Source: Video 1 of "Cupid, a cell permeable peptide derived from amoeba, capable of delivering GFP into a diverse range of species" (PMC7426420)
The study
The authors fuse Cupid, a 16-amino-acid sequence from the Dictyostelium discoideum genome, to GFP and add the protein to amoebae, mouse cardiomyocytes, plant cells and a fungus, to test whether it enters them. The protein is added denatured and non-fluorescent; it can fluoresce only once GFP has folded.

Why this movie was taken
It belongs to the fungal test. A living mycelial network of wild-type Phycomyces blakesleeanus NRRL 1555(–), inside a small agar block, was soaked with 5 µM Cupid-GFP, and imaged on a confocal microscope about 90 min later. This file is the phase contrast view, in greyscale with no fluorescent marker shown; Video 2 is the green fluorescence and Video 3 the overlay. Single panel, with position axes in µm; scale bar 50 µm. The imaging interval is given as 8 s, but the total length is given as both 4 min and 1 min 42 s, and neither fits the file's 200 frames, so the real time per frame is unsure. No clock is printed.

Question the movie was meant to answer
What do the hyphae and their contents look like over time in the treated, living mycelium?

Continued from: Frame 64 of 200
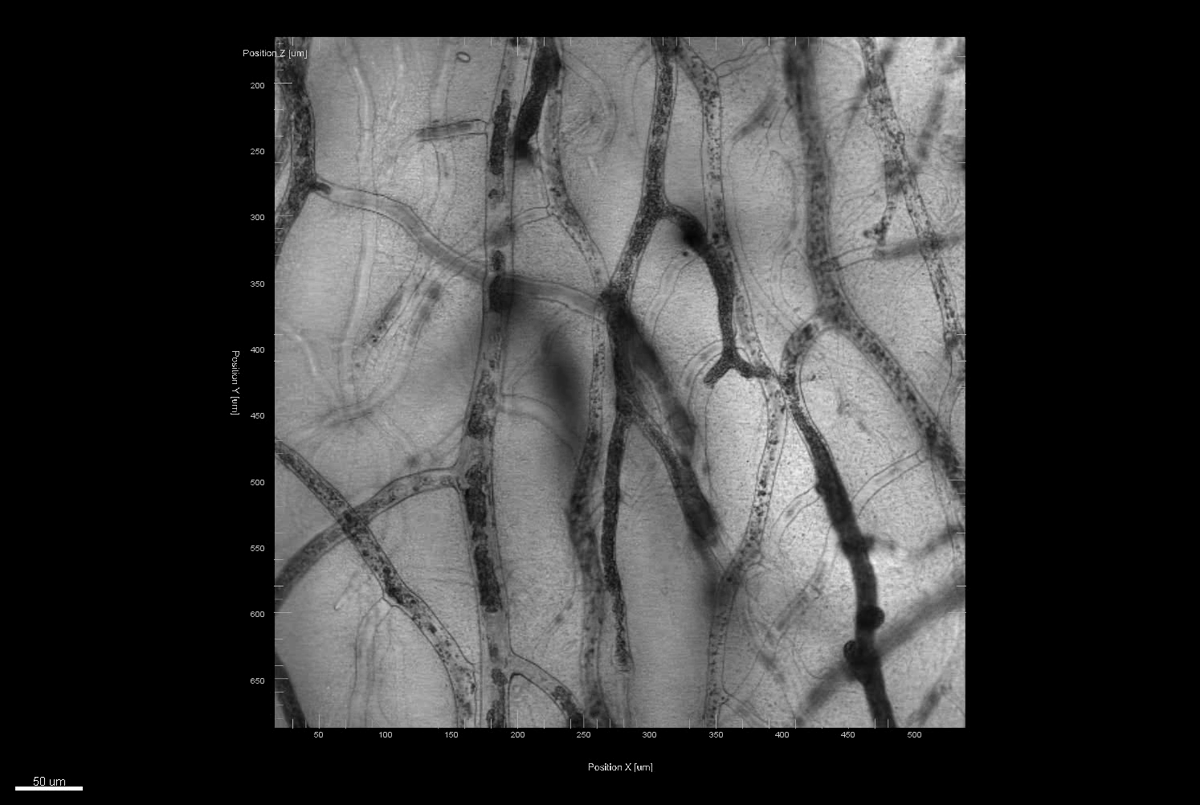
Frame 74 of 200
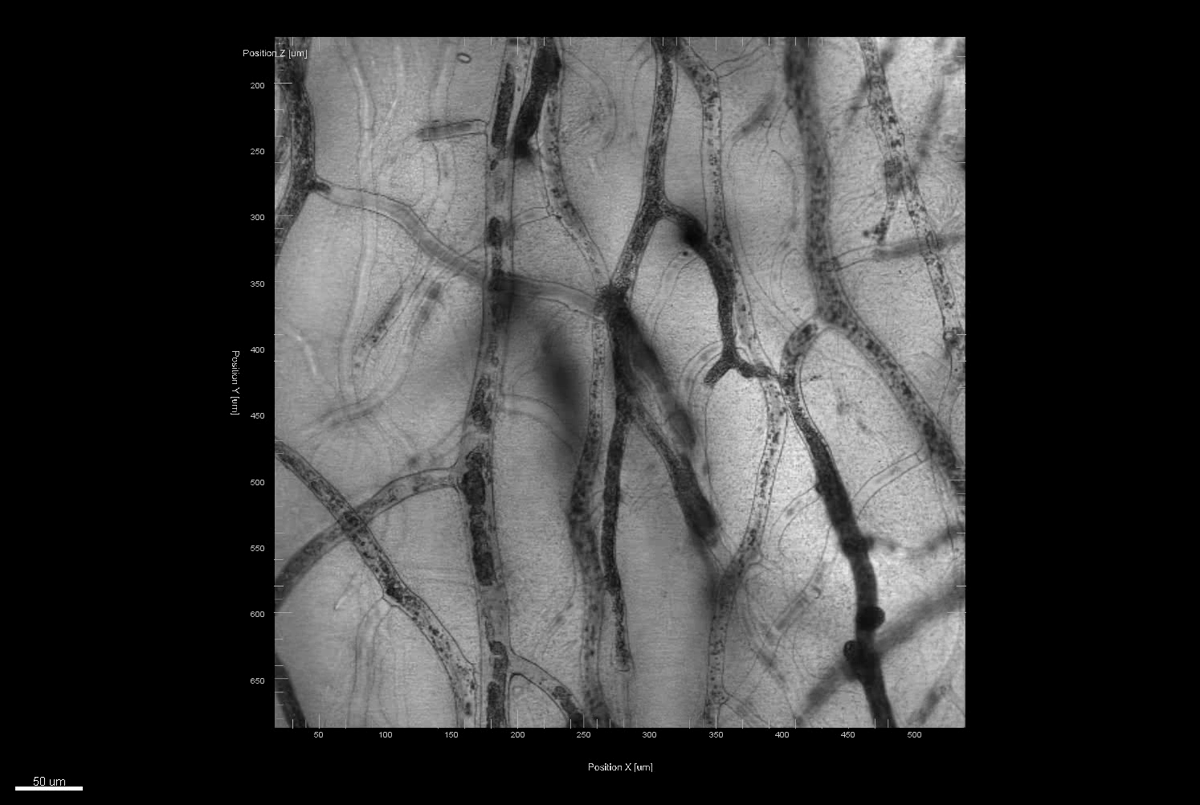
The wide hypha keeps moving its masses the same way, and the trailing column is being compressed further against the slow stretch at the upper branch mouth. The tail advances about 20 µm but the front only about 10 µm, so the column shortens again, into rounded lobes pressed close together. This supports a soft, granular mass driven from behind while its front meets drag. Beside the lobes, along the wall opposite the branch, small granules run the other way, through the clear gap ahead and on past the column. The column therefore does not fill the lumen, and this lane is probably a separate layer of cytoplasm with its own motors rather than fluid slipping past.

The clump ahead of the column creeps only about 5–8 µm, well beyond the mouth, so the slow zone extends past the branch opening and wall drag or weak tethering fits better than the branch alone. Yet the plugs around and beyond the crossing advance about 15–20 µm.

Behind the tail, the next dense packet reaches the lower branch mouth, so delivery continues. The central hypha's granular end remains in place.

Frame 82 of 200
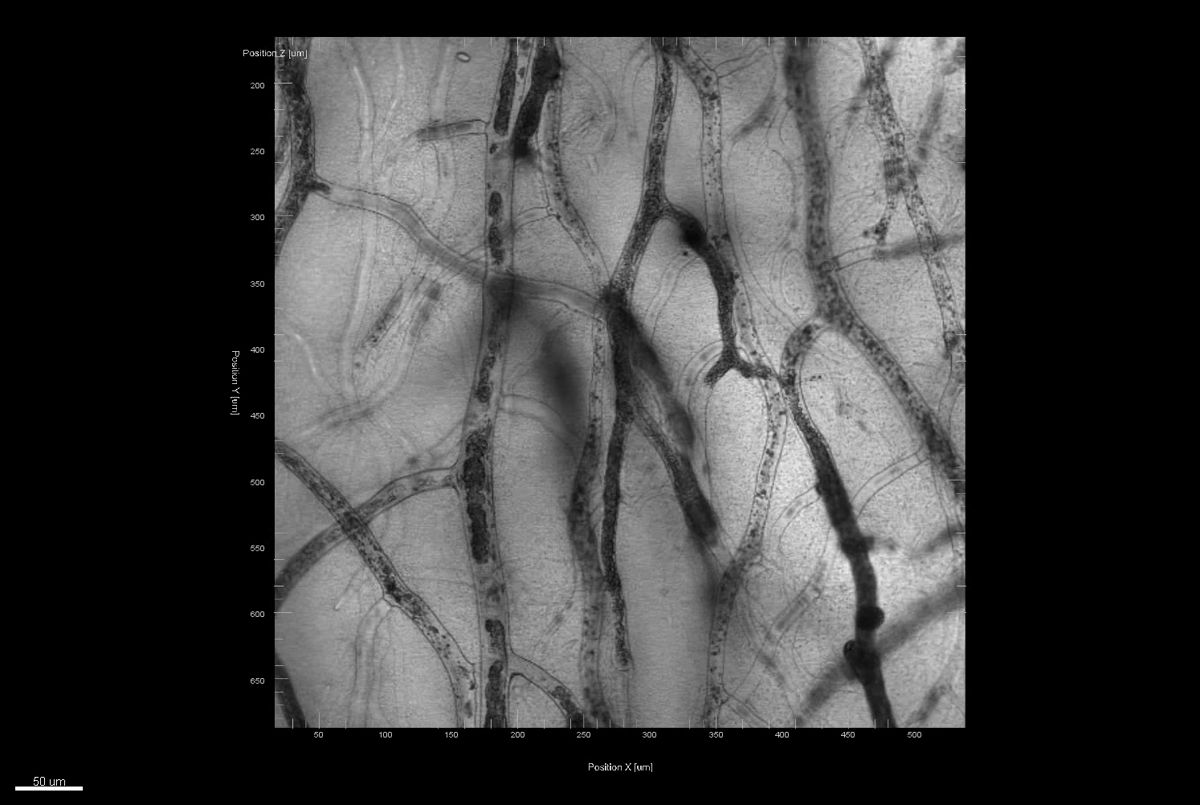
The wide hypha keeps moving its masses onward, and the trailing column is now pushing through the upper branch mouth with little further piling up. Its tail advances about 17 µm and its front about 13 µm, so compression slows while the column stays long and lobed. A soft mass may have deformed until it could slide past, or a weak attachment may have yielded.

The clump ahead now leaves the slow stretch: it advances about 15–20 µm, draws out along the tube and widens the clear gap behind it. Resistance is thus strongest around the mouth and eases beyond it. The plugs past the crossing travel about 15–20 µm, while the long plug farthest downstream covers only about 10 µm, so the masses are not locked together.

The small clump leading the next packet advances about 16 µm and leaves the lower branch mouth behind. The packet's own front, moving at a similar pace, lies at that mouth, with no visible diversion into the branch. The central hypha's granular end remains in place.

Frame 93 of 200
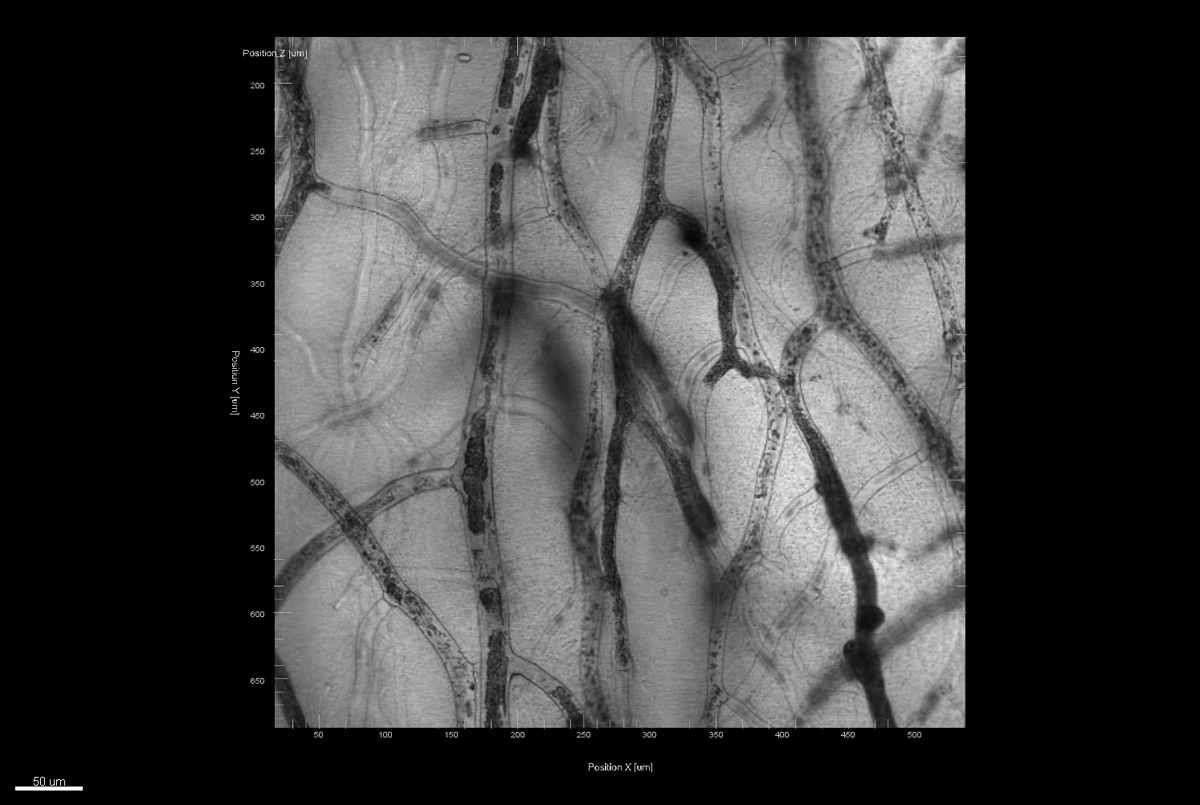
The wide hypha keeps moving its masses in the same direction, and its trailing column goes on being squeezed: the tail advances about 20 µm and the front only about 15 µm, and the lobes now look more fused. The clump ahead moves about as far as the column's front, so the space between them hardly changes, but it trails a narrow strand that nearly bridges that space. The strand suggests that the clump's rear is dragging on the wall cytoplasm or held by a weak tether, while its front is pulled onward.

Behind the column, the small clump and the front of the next packet each advance roughly 20–25 µm and stay close together. The lower branch mouth thus does not visibly slow a bulky mass, whereas the upper one does; a branch opening alone is not enough to cause the drag. Beyond the crossing, plugs advance about 20 µm, including the long one that previously lagged, so resistance to each mass changes with time. The central hypha's granular end remains in place.

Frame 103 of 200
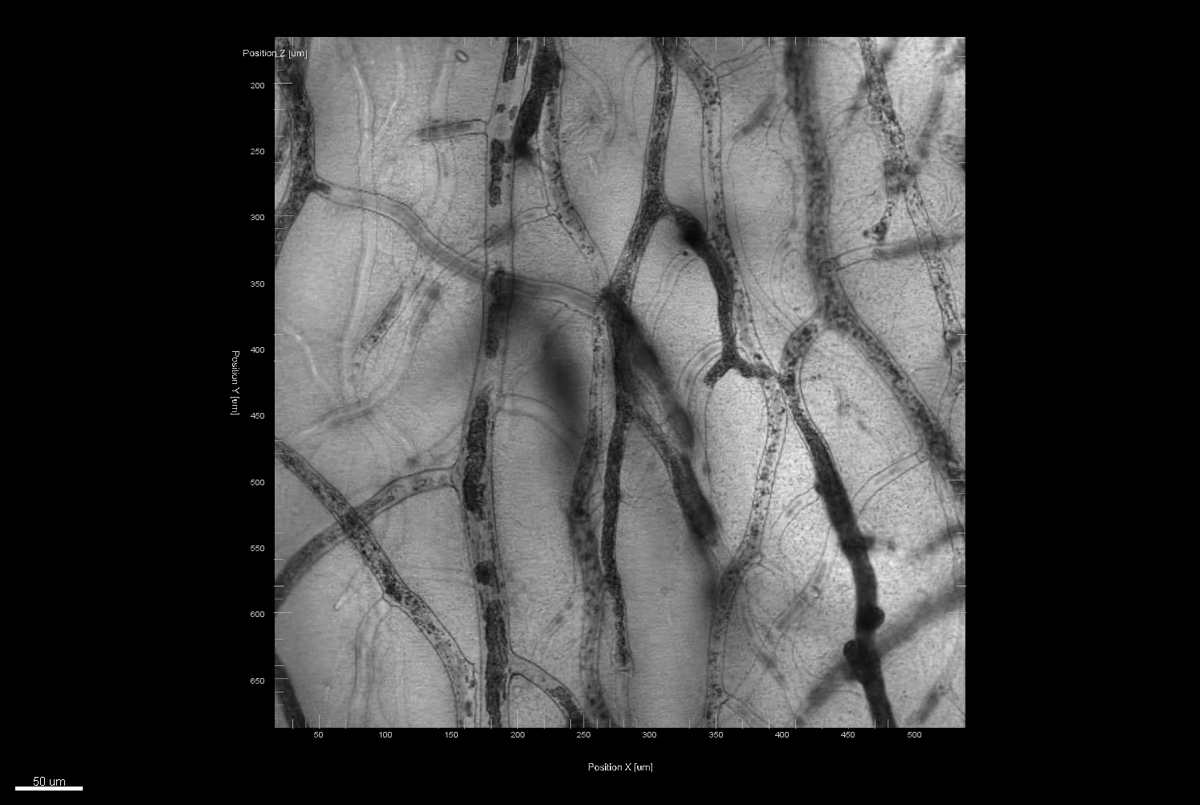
The wide hypha keeps moving its masses the same way, and they now recover from the earlier crowding. The trailing column moves as a unit, front and tail both advancing roughly 12–15 µm, so it is no longer shortening. The clump ahead pulls in the thin strand it trailed: its rear advances at least 15 µm and a clear gap reopens. A yielding attachment would do this, as would viscous material dragged slowly along the wall cytoplasm and finally drawn after the main mass. Either way, the hold was temporary.

Behind the column, the small clump and the front of the next packet both advance about 20 µm, keeping a gap of roughly 10 µm. Both gain on the column, whose tail is nearing the slow upper branch mouth. Speed therefore seems to depend on where a mass lies along the tube more than on its size. Plugs beyond the crossing advance about 15 µm; the central hypha's granular end remains in place.

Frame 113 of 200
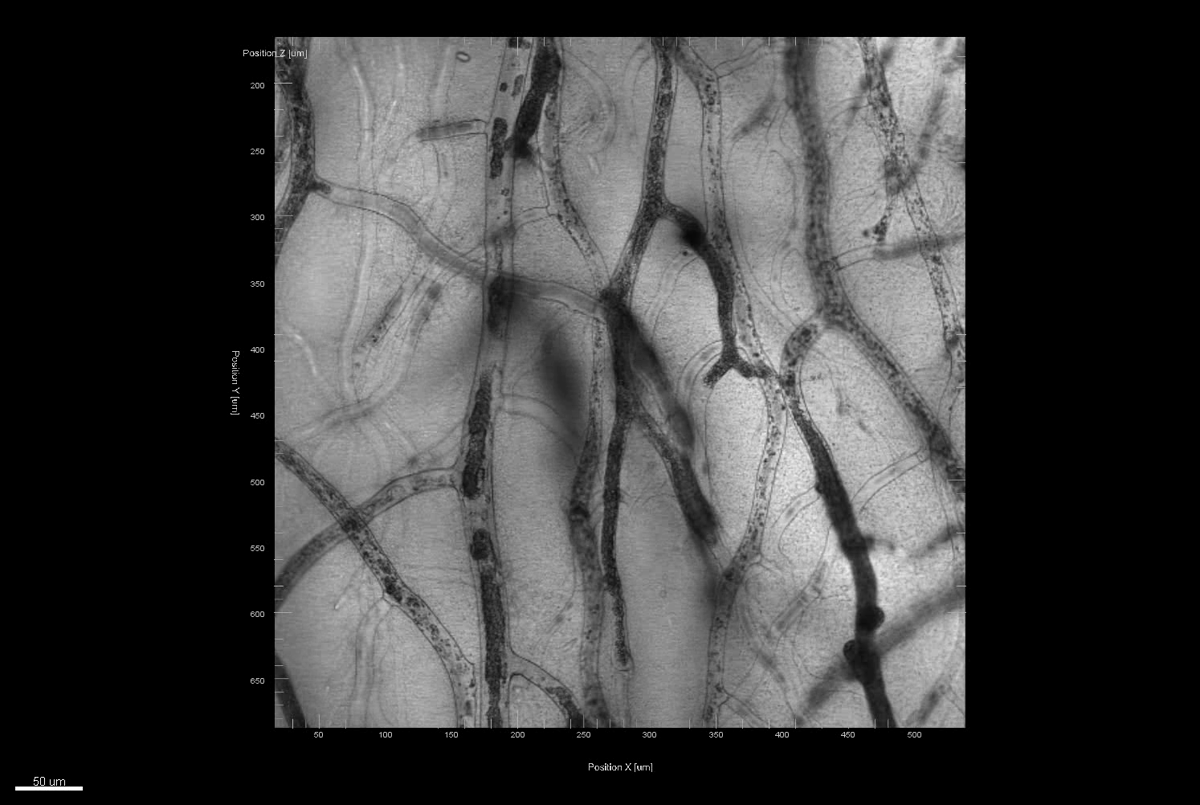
The wide hypha keeps moving its masses the same way, and its trailing column is now being stretched instead of squeezed. The front advances about 15 µm and tapers, while the rounded tail at the upper branch mouth moves somewhat less. Front and rear therefore meet the slow zone in turn: the front has cleared it and is drawn onward, while the bulky tail drags. The clump ahead pulls its rear in by nearly 20 µm and gathers at the crossing, so the gap stays open, which supports my view that its hold was temporary.

Behind the column, the small clump travels about 20 µm, looks longer, and closes on the slow tail. The next packet's front moves faster still, about 20–25 µm, so the gap to that clump shrinks too: deliveries queue up behind the slow mouth. The packet runs back as a nearly continuous column past the lower branch mouth, with only slight thinning there. Plugs beyond the crossing advance about 15–20 µm. The central hypha's granular end stays in place.

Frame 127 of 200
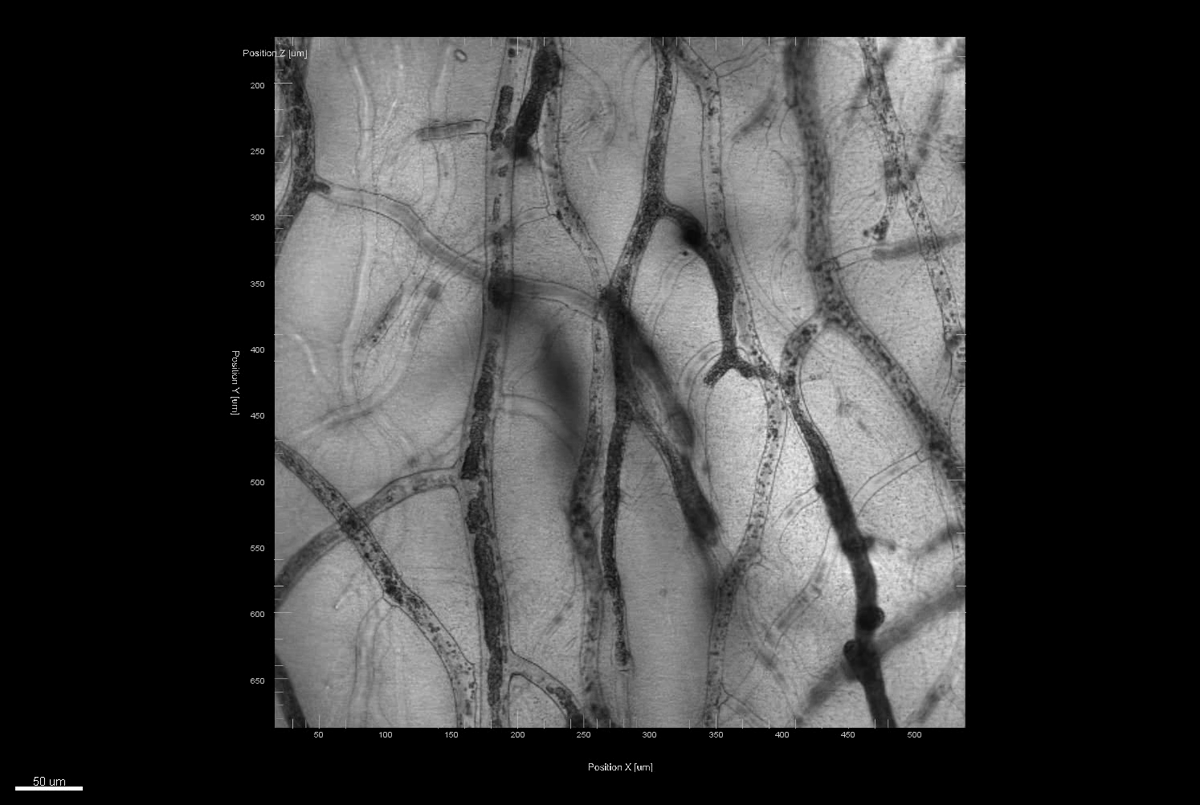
The wide hypha keeps moving its masses the same way, and the next packet is catching up with the column whose tail drags at the upper branch mouth. That tail advances only about 12–15 µm and now looks blunt against the opening, while the column's front runs farther, close to the crossing hypha, so the column stays stretched. The branch mouth therefore slows each dense mass in turn, probably through wall drag or slower flow in the widened lumen.

The small clump behind elongates, its rear covering about 20 µm, and shrinks the clear gap, with the packet following so tightly that the two nearly join. Fluid between the masses has probably slipped past them or thinned along the wall. Clumpy material still fills the lumen past the lower branch mouth.

Beyond the crossing, a plug advances about 25 µm past the stub branch, while a sizeable clump along the opposite wall travels about 40 µm the other way and passes it. Such close passing in one tube is hard to explain by a single pressure-driven flow and points to motor-driven transport near the wall. The central hypha's granular end remains in place.

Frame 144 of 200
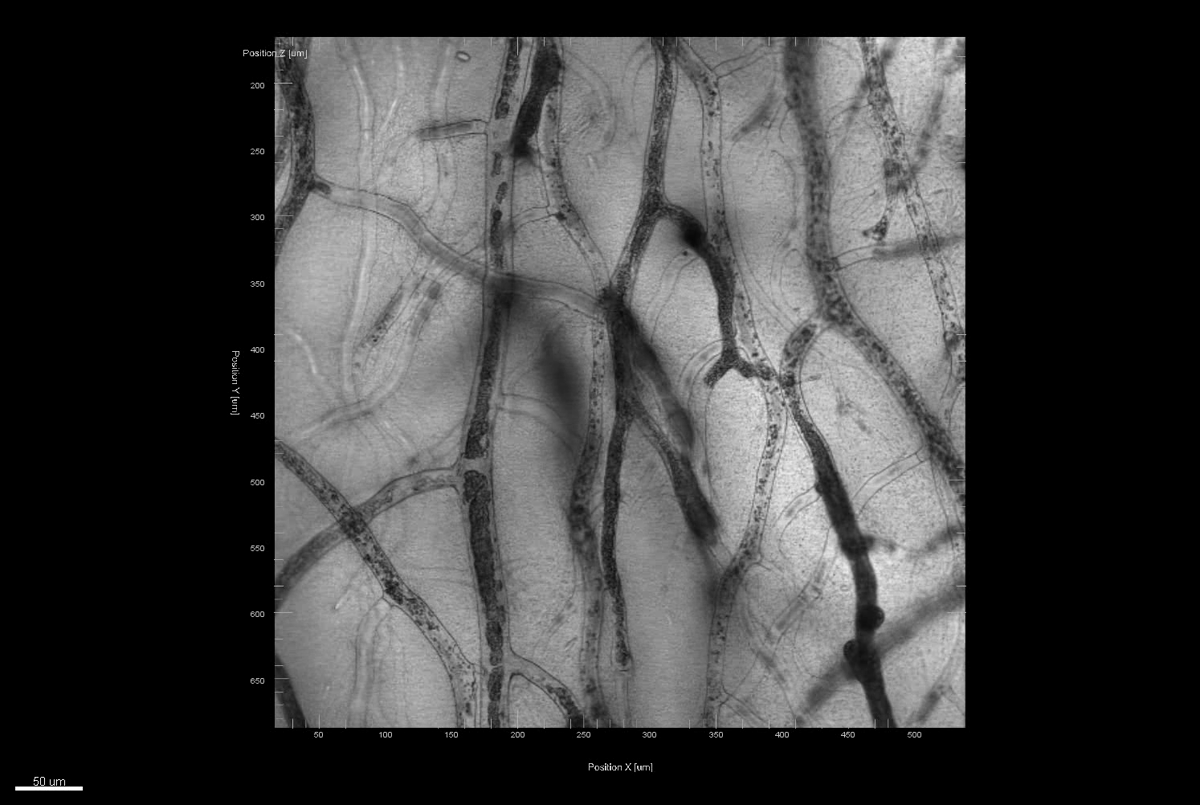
The wide hypha keeps moving its masses the same way, and the upper branch mouth passes the drag from one mass to the next. The column's blunt tail, after a slow advance of about 15 µm, has just cleared the mouth, while its front runs on beneath the crossing hypha. The following packet has absorbed the small clump ahead of it into one broad mass that nearly fills the lumen. Its blunt front now sits at the opening, still separated from the column by a short clear stretch. The two deliveries thus did not coalesce, so a layer of fluid, or possibly a vacuole, persists between them.

Past the crossing, the clump that had gathered there emerges as a drawn-out spindle, as expected of a soft mass in faster flow, with a smaller piece travelling ahead. A second small clump lies between them but is moving the opposite way: it has come back about 35–45 µm from near the stub branch and now meets the spindle's front. Granular supply still fills the lumen around the lower branch mouth, and the central hypha's granular end remains in place.

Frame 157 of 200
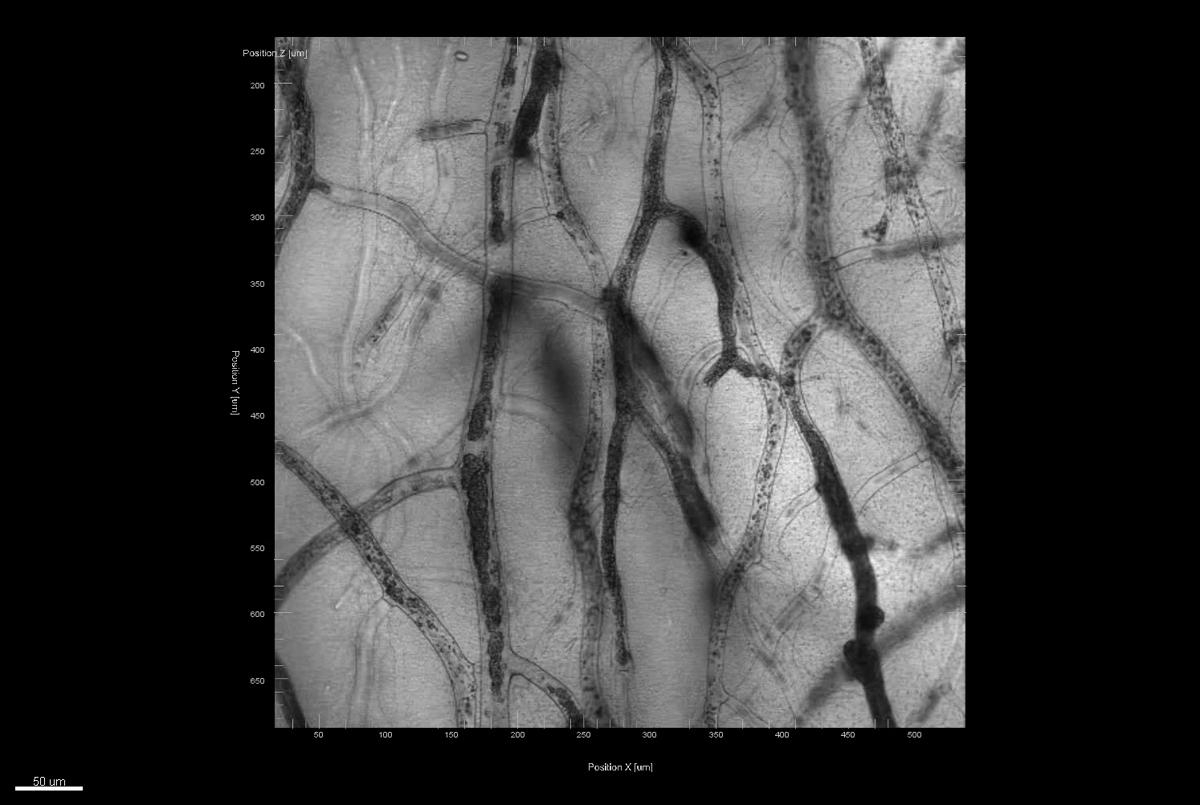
The wide hypha keeps moving its masses the same way, and the second delivery now enters the upper branch mouth without merging with the first. The column's tail and the packet's front each advance about 13 µm, preserving a clear gap of roughly 10 µm. Such matched steps suggest that the gap is carried along as a real compartment, either a slug of watery fluid or a vacuole, rather than being squeezed out. The packet's front broadens at the opening, with a paler lane beside it along the opposite wall, the side used by the counter-moving granules.

Behind, the packet's rear comes into view near the lower branch mouth, with largely clear lumen following. This delivery therefore does have an end, again alternating dense and clear content.

Past the crossing, the spindle is drawn out further: its front advances about 30 µm and its tail about 15–20 µm, leaving clear lumen behind. The small clump that met it from ahead slides back alongside, so masses moving in opposite directions can pass without stopping each other. The column's front has not visibly emerged, though the crossing hypha obscures it. The central hypha's granular end remains in place.

